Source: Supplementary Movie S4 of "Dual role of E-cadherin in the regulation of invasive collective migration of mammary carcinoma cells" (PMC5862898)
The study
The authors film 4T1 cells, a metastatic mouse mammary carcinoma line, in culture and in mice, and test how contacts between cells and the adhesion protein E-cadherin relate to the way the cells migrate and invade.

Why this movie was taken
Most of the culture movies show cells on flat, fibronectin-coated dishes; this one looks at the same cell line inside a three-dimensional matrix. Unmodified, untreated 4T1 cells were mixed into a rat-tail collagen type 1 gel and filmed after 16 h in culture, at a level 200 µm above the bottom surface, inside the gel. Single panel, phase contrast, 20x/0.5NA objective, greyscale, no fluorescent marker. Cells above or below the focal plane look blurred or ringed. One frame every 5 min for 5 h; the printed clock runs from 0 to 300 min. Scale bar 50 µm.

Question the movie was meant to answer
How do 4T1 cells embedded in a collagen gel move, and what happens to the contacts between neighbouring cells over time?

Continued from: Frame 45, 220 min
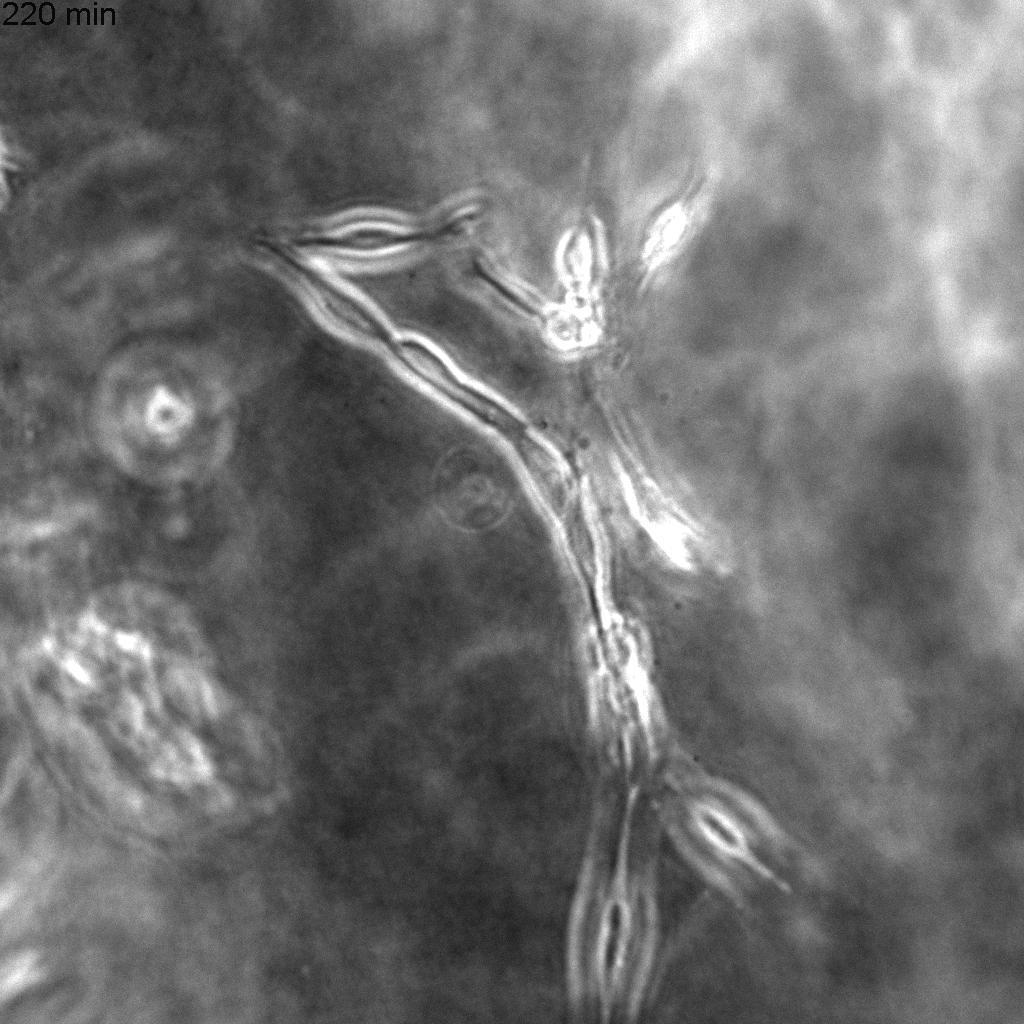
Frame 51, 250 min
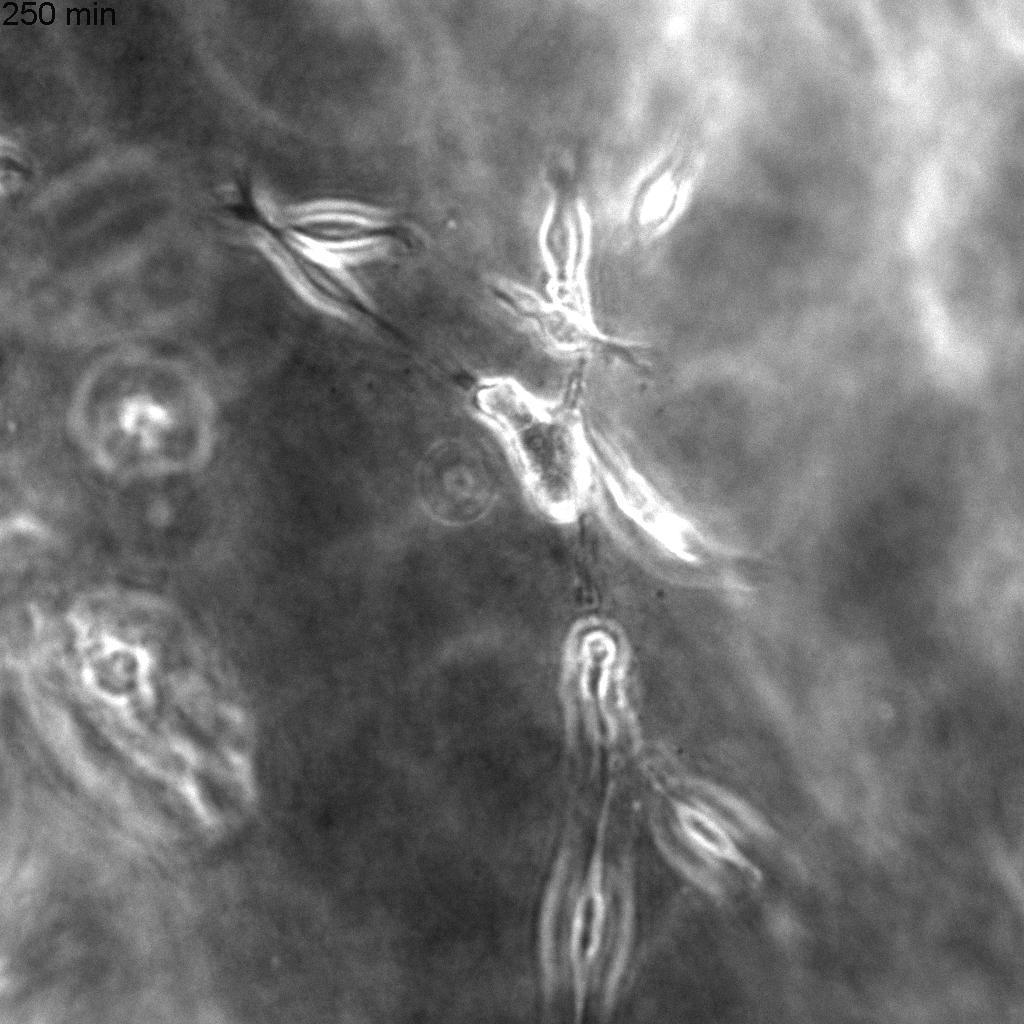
The file comes apart at both ends, while the cells in its middle pull together into one compact cluster. The contact between the leading cell's two daughters gives first: from about 230 min the rear daughter slides back over the middle cell and draws out a tether roughly 40 µm long, still continuous at 240 min but barely traceable at its middle by 250 min. The front daughter stays beside the slender cell. On flat dishes these cells also draw out such tethers as they part. Meanwhile a body from the narrow cell slides up off the cell below, touching it only by its tip at 240 min. By 245 min it has let go, jumped roughly 20 µm and rounded against the cluster, leaving granular residue on the empty strand. This fits actomyosin shortening once the end grips fail, with inner contacts that hold better, although boundaries inside the cluster are no longer clear.

The rounded partner meanwhile grows a process down to the cluster, apparently touching it by about 235 min, plus another into the matrix. Its process toward the slender cell finally shortens, and the slender cell's facing end also withdraws, so no lasting contact formed there.

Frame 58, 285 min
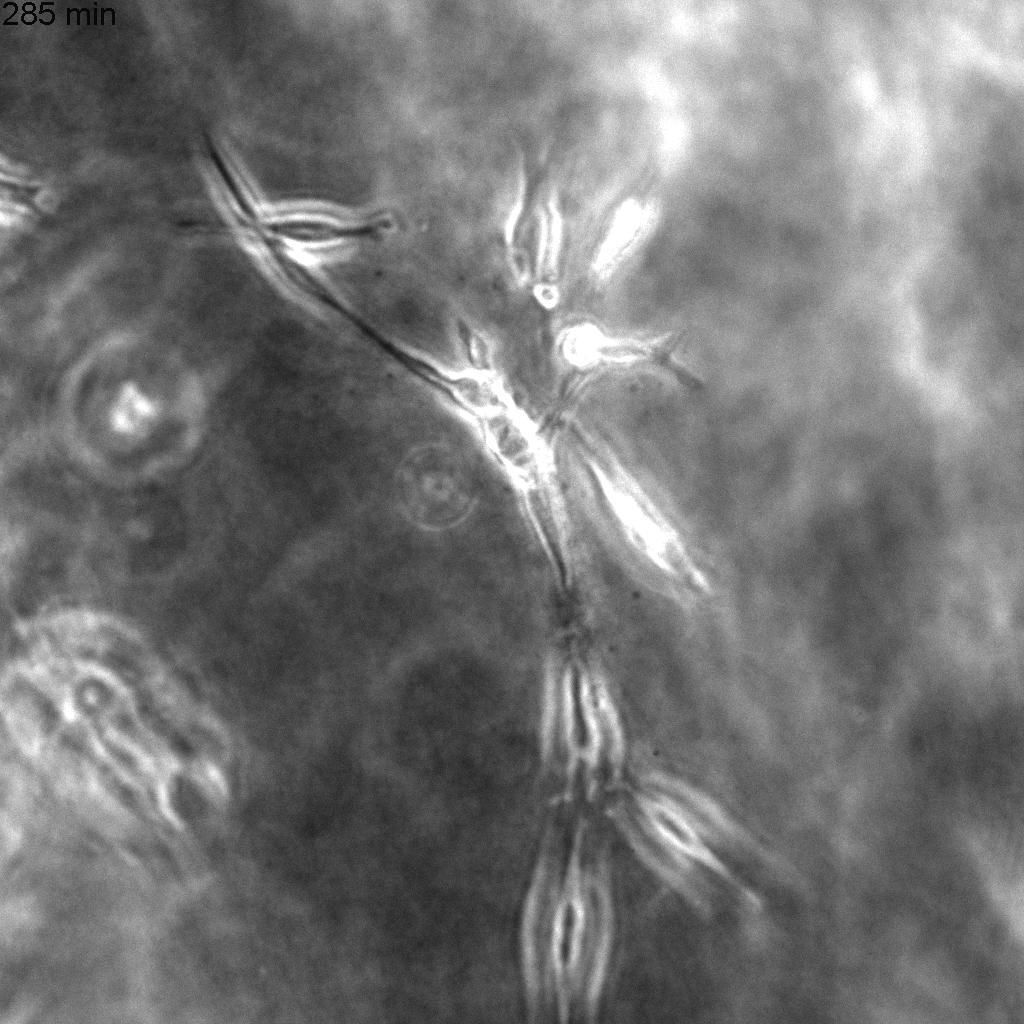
The cluster re-extends at both ends and rejoins the front daughter, while the lower gap narrows but stays open. From about 255 min a process grows down the emptied strand, reaching the granular residue by 270 min; it stops just short of the cell below, which has itself changed from a blunt to a tapered shape. At the other end, the stretched tether has faded in its middle. A thicker process grows out from the cluster along its line as the front daughter's tail thickens toward it, and they meet by 275–280 min. The upper break was therefore temporary. Regrowth along these two lines again favours guidance by retained fibres or cleared matrix. As tension lengthens the cluster, separate cell bodies reappear inside it.

The front daughter meanwhile pushes its spike on past the slender cell. The two now cross, which suggests sliding at different depths rather than a stable tip contact.

The rounded partner loses its process toward the slender cell, pulls off its upright neighbour by about 270 min and rounds up around its outward, branched process. A thin strand still runs from it to the cluster. The cluster also sprouts a short new spike toward the upright cell.

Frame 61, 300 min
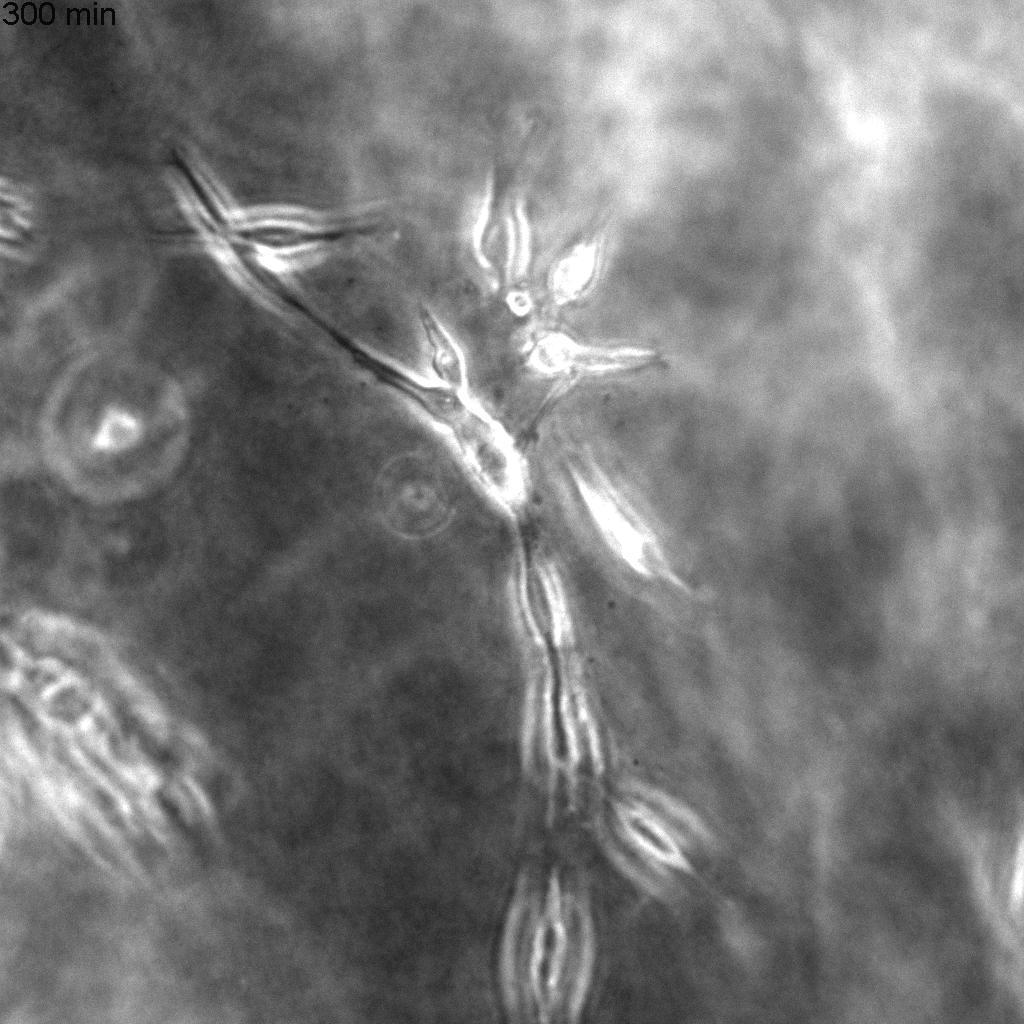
A whole cell now leaves the cluster along the emptied strand, so the process I saw growing there was its front. By 290 min its body has entered that process, and by 295 min it is a distinct spindle whose tip meets the cell below, closing the last gap. A thin neck with granular residue still tethers it to the cluster, as if it crawls by front grip and rear contraction without yet breaking contact. Whether E-cadherin holds either end is not visible.

The opposite link, to the front daughter, persists, and the spike toward the upright cell lengthens into a process with a small swelling.

The bright departed cell slides back toward the rounded partner, which puts out small blebs or ruffles on the facing side; a renewed contact is possible. Farther down, the bottom cell withdraws its upper tip, opening a gap.

Over five hours, these cells mostly moved in files along reused tracks, repeatedly breaking and remaking contacts.

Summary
4T1 cells in this collagen gel move by extending protrusions, probably gripping fibres through integrins, and pulling their bodies forward by actomyosin contraction, with neighbours linked as loose files. By 70 min the slender cell had released its neighbour, while the file's main junction stretched but held. By 110 min that file was best read as a leading, a middle and a narrow cell, the first two joined by a thin tether. Three cells rounded up and then probably divided: the narrow cell (sphere at 95 min, cleft at 115 min), the farther cell (105 and 145 min) and the leading cell (150 and about 175 min). By 155 min the farther cell's upper daughter had joined the chain along the granular strand. The leading cell's tether failed by 165 min and the link re-formed by 195 min. Between 230 and 250 min the file came apart at both ends and its middle contracted into a cluster. The upper gap closed by 280 min and the lower by 295 min.

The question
The movie answers the question partly. It shows these cells moving mainly as elongated cells in chains, with some moving alone, and their contacts repeatedly stretching into tethers, breaking and re-forming within tens of minutes. The clearest sequence is the intact link at 110 min, its loss at 165 min and return by 195 min, then the contracted cluster at 250 min and the reconnected file at 300 min. Separation was often temporary. This matches flat cultures, where 4T1 cells constantly break and remake contacts despite expressing E-cadherin [PMC11391819]. Several apparent contacts may be cells overlapping at different depths. Without a marker, the movie cannot show whether E-cadherin forms the junctions, and one field over five hours cannot establish how common this behaviour is.

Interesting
First, cells regrew repeatedly along granular residue and the lines of old tethers (170–195 and 255–300 min). Tethers that outlast visible contact, retained fibres or cleared collagen could each guide this. I am fairly confident about the reuse, but not its cause. Collagen reflectance imaging with a membrane label, with and without protease inhibition or E-cadherin depletion, would separate these.

Second, probable divisions added cells along the file's axis (115–220 min). The narrow cell kept its broad contact with the middle cell through division, whereas the leading cell, linked by a thin tether, lost it. In other cells, mitosis weakens matrix adhesion but strengthens adhesion to neighbours [PMC10104879], so contact area may decide which links survive. My confidence is moderate; histone and membrane reporters, with E-cadherin depletion, would test it.

Third, a body from the narrow cell jumped roughly 20 µm into the cluster within 5 min of losing its lower contact (240–245 min), suggesting that the chain carries tension and that end contacts yield before inner ones. I am moderately confident in the tension, less in the strength ranking. Laser cutting of links, myosin inhibition and E-cadherin imaging would test both.

